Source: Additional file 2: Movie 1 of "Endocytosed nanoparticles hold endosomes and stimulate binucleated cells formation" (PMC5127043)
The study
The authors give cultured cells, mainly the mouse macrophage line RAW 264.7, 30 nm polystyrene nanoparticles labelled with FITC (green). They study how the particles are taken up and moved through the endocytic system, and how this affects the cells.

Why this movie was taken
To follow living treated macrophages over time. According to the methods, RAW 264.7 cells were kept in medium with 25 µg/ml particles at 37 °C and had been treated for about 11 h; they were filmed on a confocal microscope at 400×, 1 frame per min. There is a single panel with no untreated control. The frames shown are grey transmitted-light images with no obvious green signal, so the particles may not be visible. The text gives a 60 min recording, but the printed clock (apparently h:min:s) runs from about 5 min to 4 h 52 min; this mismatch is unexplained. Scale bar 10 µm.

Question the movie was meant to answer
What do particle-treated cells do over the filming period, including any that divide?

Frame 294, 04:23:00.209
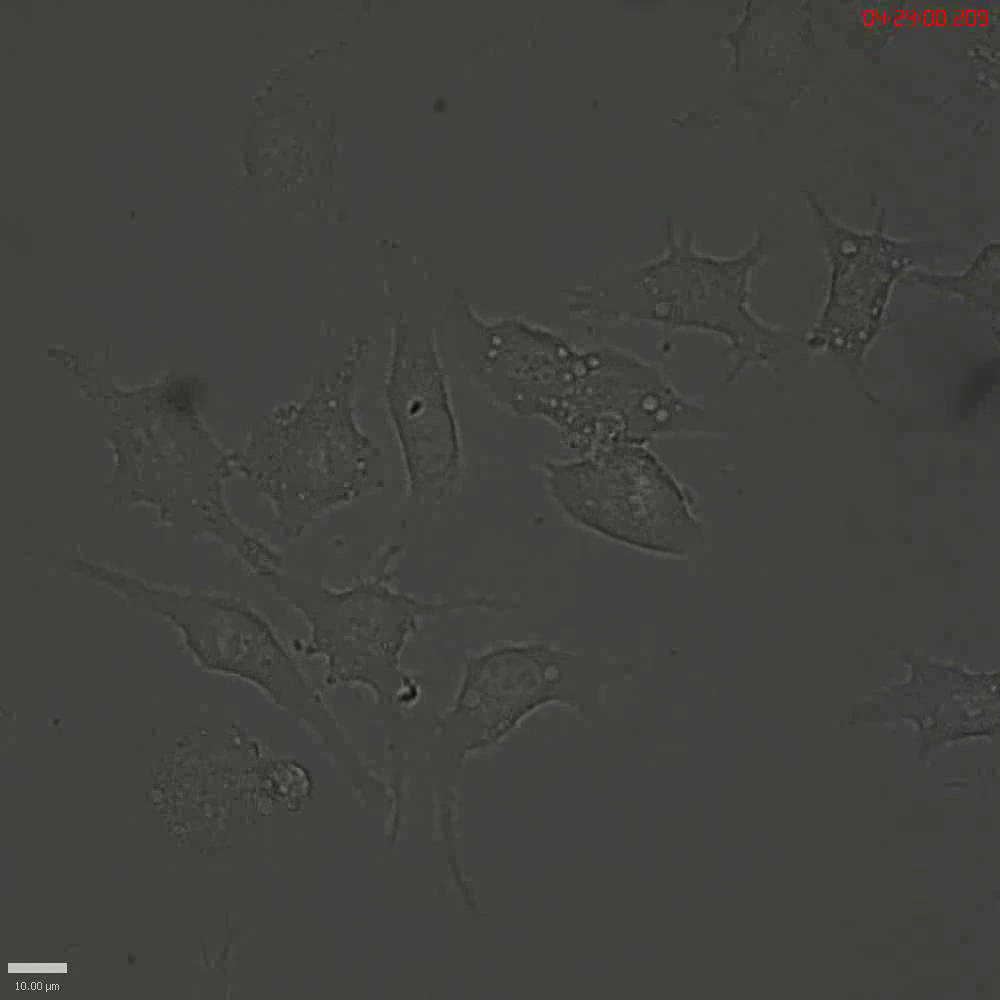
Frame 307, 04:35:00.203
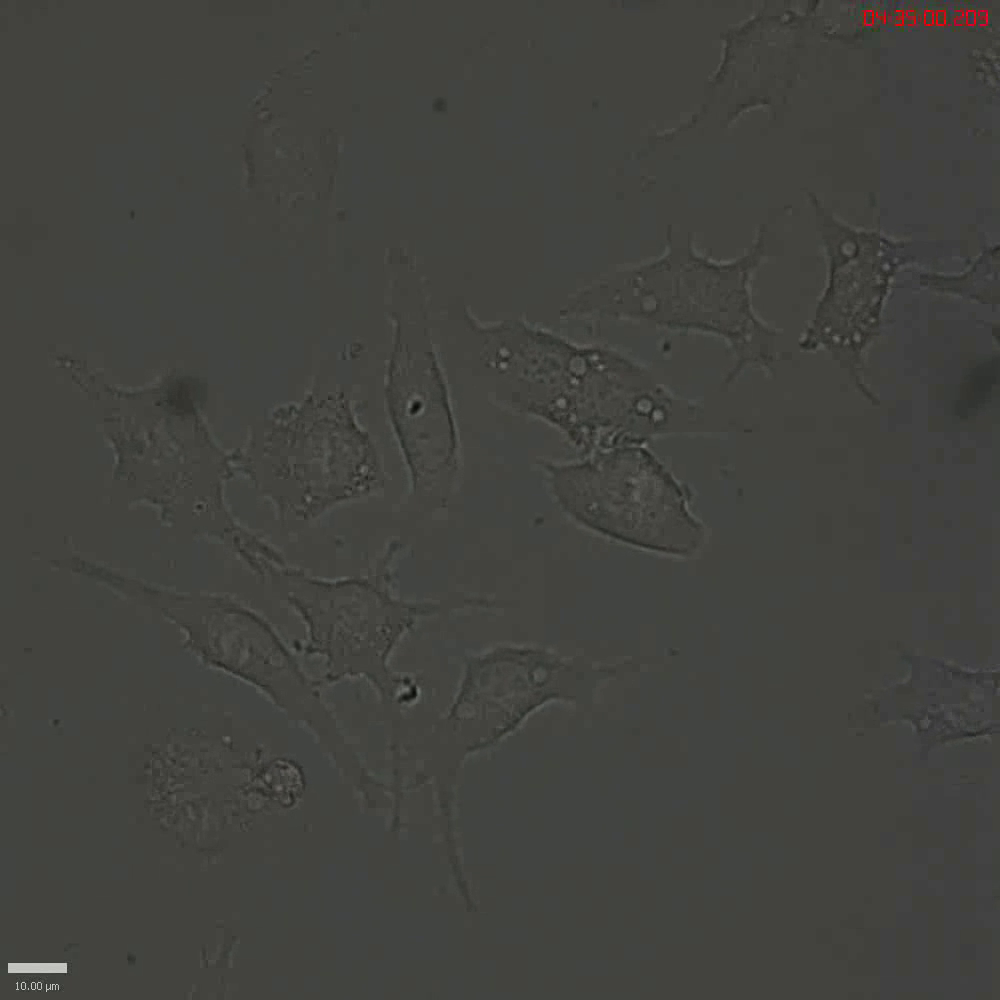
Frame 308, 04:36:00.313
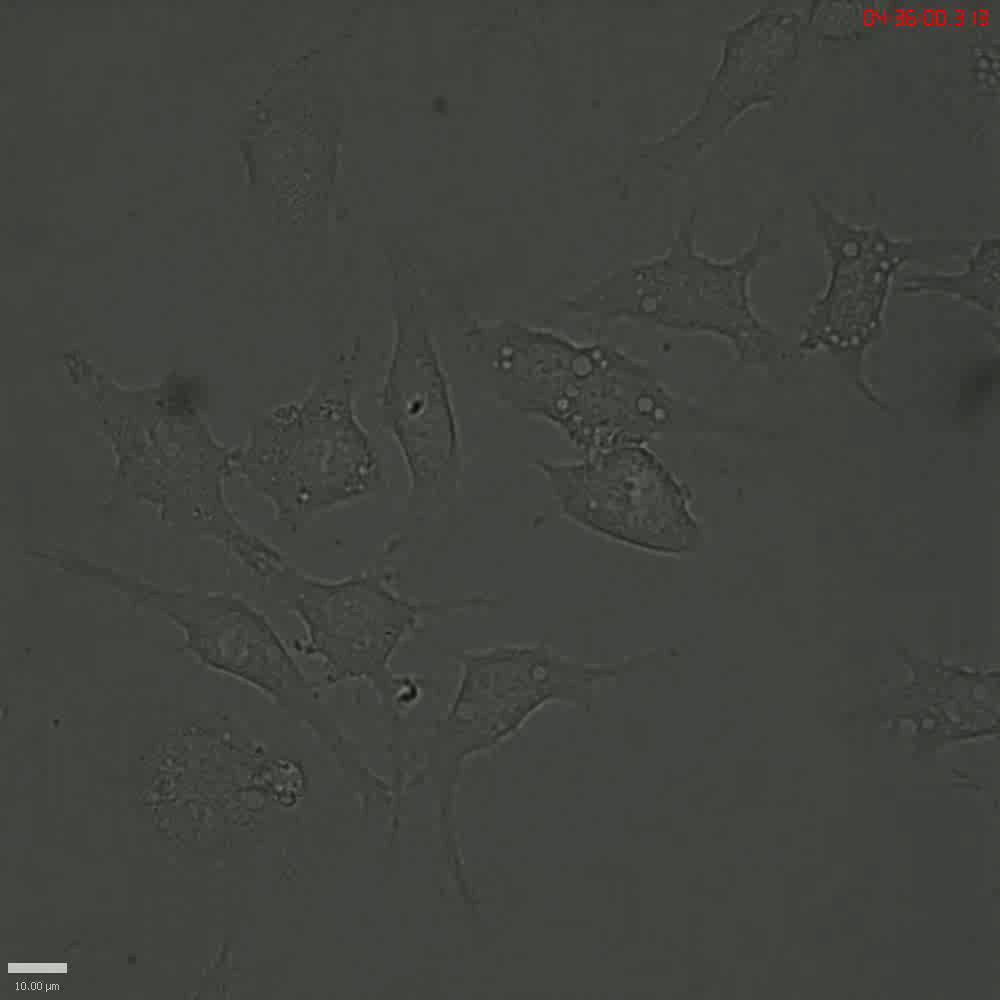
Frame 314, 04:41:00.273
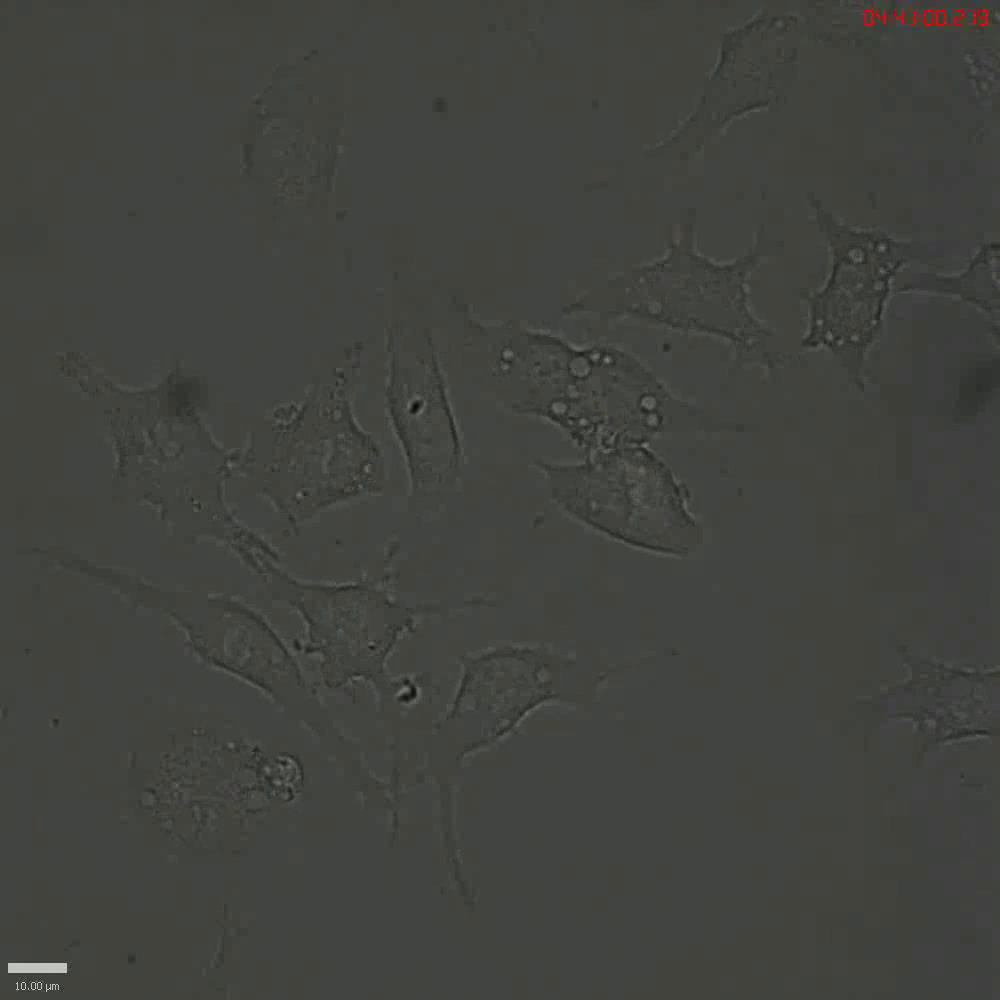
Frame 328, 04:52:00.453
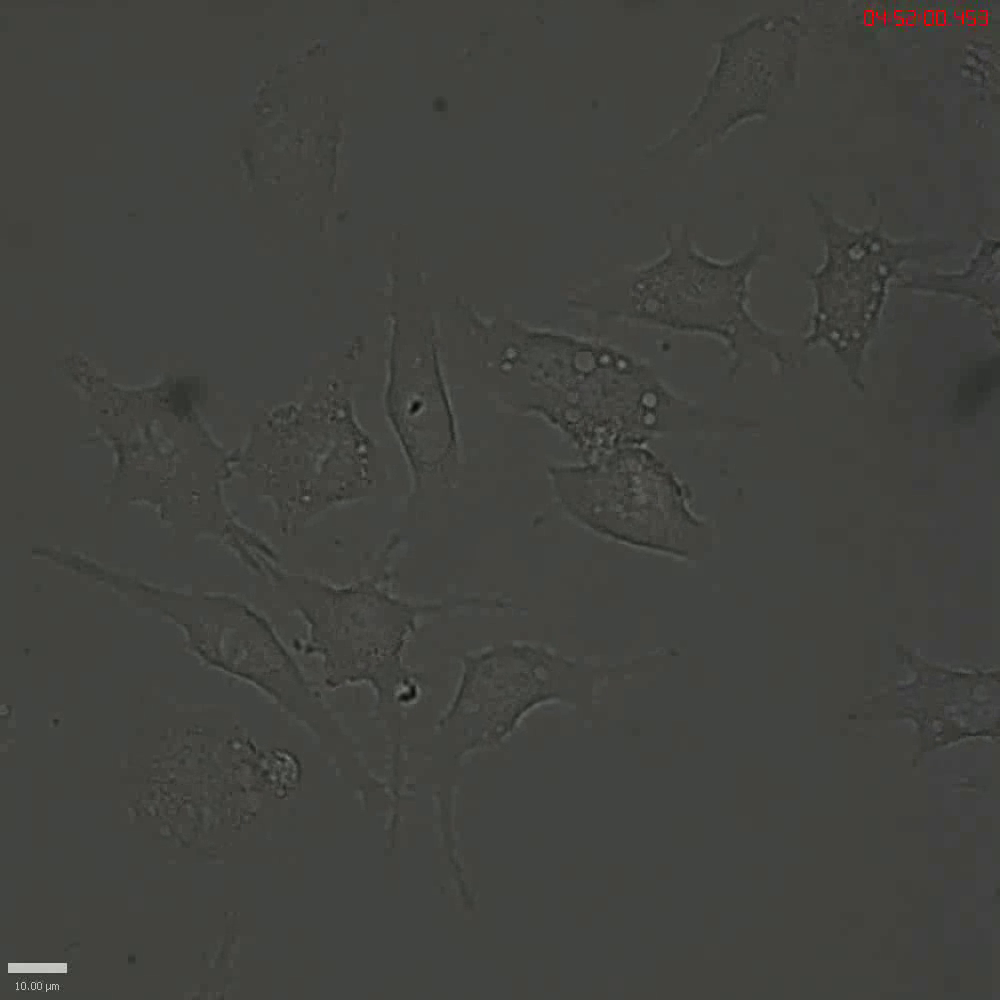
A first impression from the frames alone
A vesicle from one daughter's side apparently fuses with one from the other. In the frames, at about 04:29, minutes after the cleft is lost, a vesicle about 1.4 µm wide from the smoother daughter's side meets one about 2.6 µm wide from the other side. The small one then disappears and the large one widens to about 3 µm. Established knowledge: endolysosome fusion requires both vesicles in one cytoplasm. Inference: the event serves as a label-free test of cytoplasmic continuity, independent of the outline. Vesicles stacked in depth or a focus change could mimic it.

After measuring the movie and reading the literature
Vesicles from two failed-division daughters apparently merge
In one macrophage whose division failed, about five minutes after the cleft between the two daughters disappeared, a small vesicle from one daughter met a larger one from the other and vanished within a minute as the larger one jumped in width, which probably, but not certainly, means they fused.

A macrophage divides, its daughters stay joined by a bridge, and later the cleft between them disappears. Did a vesicle from one daughter then fuse with one from the other? This is one event in one pair, without z-stack, label, control or repeat.

The event is in the pixels. The small vesicle can be followed at the left daughter's inner edge for more than fifty frames, the large one on the right daughter for about a hundred. As the cleft closes, about 04:20-04:24, they are brought together. They touch at 04:27-04:28; at 04:29 the small one is gone and the large one is wider, about 2.3 to 3.0 µm, lastingly. Over frames 230-328 this is the large vesicle's biggest step, 0.68-0.76 µm against at most 0.42 at other times and 0.34 in a distant vesicle. A looser automatic version separated it poorly, 0.29 against 0.25. Neighbours keep their width, so a focus change over the field is unlikely, and the state survives later picture updates.

Fusion is the best reading, at about 68%. Late endosomes in other cells finish homotypic fusion in under a minute, and other touching vesicles here stay separate. Several results count against it. Another vesicle, C, vanished nearby at frames 290-291 with no partner growing, so disappearance alone is weak evidence. The large vesicle grew more than the small one could supply, and dimmed. A new spot appeared at frames 302-303 and grew to the lost vesicle's size; it may be the small vesicle, C, or neither. Stacking has mimicked fusion before.

The first reader's inference is partly right. Fusion would need one cytoplasm, but it would not be the first sign of it: the bridge persists, its boundary is not visible from about frame 200-212, and another left-daughter vesicle had reached the large one by 294-296. The name "endolysosome" is unsupported; the authors saw no Rab7 or LAMP-1 colocalisation. The other pair inspected did not rejoin and gives no test.

The paper uses this pair as its example of failed cytokinesis (Fig. 2b) and proposes endosome fusion as the origin of large vesicles, but the passages and six figures seen do not show cross-daughter fusion. The nearest other paper opened, on incomplete cytokinesis in osteoclast precursors, concerns cells, not vesicles. What remains new is a single probable event of a known kind, of modest interest.

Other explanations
1. S slid under or over B, left the focal plane, and perhaps came out as N. About 20%. For: C vanished at 290-291 with no partner, so loss of a spot is not proof of fusion; N ends at S's size; stacked vacuoles have been mistaken for fusion (PMC2998430). Against: N starts faint and small (0.74 µm), lies about 6 µm from S, and is also about as close to where C was lost (607,367), so it may be C or a new vesicle; sliding does not explain B's lasting step.
2. Independent events: S left focus or was lost as C was, and B widened from local focus, flattening or another partner. About 9%. For: B dims and over-grows. Against: same minute, at the point of contact; neighbours and the distant vesicle do not change.
3. Compression artefact. About 3%. For: coarse blocks, smeared frame 300. Against: the state persists through later updates to the end.
The two daughters may always have been one cytoplasm through the bridge; this does not conflict with fusion, only lowers what it proves.

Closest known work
PMC5127043 (opened by passages, all figures): same movie and pair, failed cytokinesis, LVLS by endosome fusion proposed; does not report fusion across daughters in the passages found.
PMC4751386 (nearest other; opened by passages): time-lapse of macrophage-lineage cells becoming binucleate by incomplete cytokinesis; passages read do not describe vesicles.
PMC11498936 (opened by passages): homotypic late-endosome fusion completes in 20-50 s, which fits one 1-min frame; no division.
PMC2998430 (opened by passages): vacuole fusion in macrophages, with the stacking warning; within one cell.
PMC9669650 (abstract only): organelle exchange through germ-line bridges. PMC6702736 (abstract only): furrow regression and binucleation.
Left as new: one probable, unlabelled fusion between vesicles tracked from different daughters.

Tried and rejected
A check's B track (jumped to a neighbour). Automatic lost-spot null (missed S and C, fails positive control). Automatic LoG-centred width test (loose centring, weak result 0.29 vs 0.25), replaced by refitted centres. Conservation of volume or area as proof (failed). LW's loss at frame 307-308 as a second fusion (whole picture changes there). Endolysosome identity (unsupported). N as certain re-emergence of S, or of C (undecided). Searches: checks.

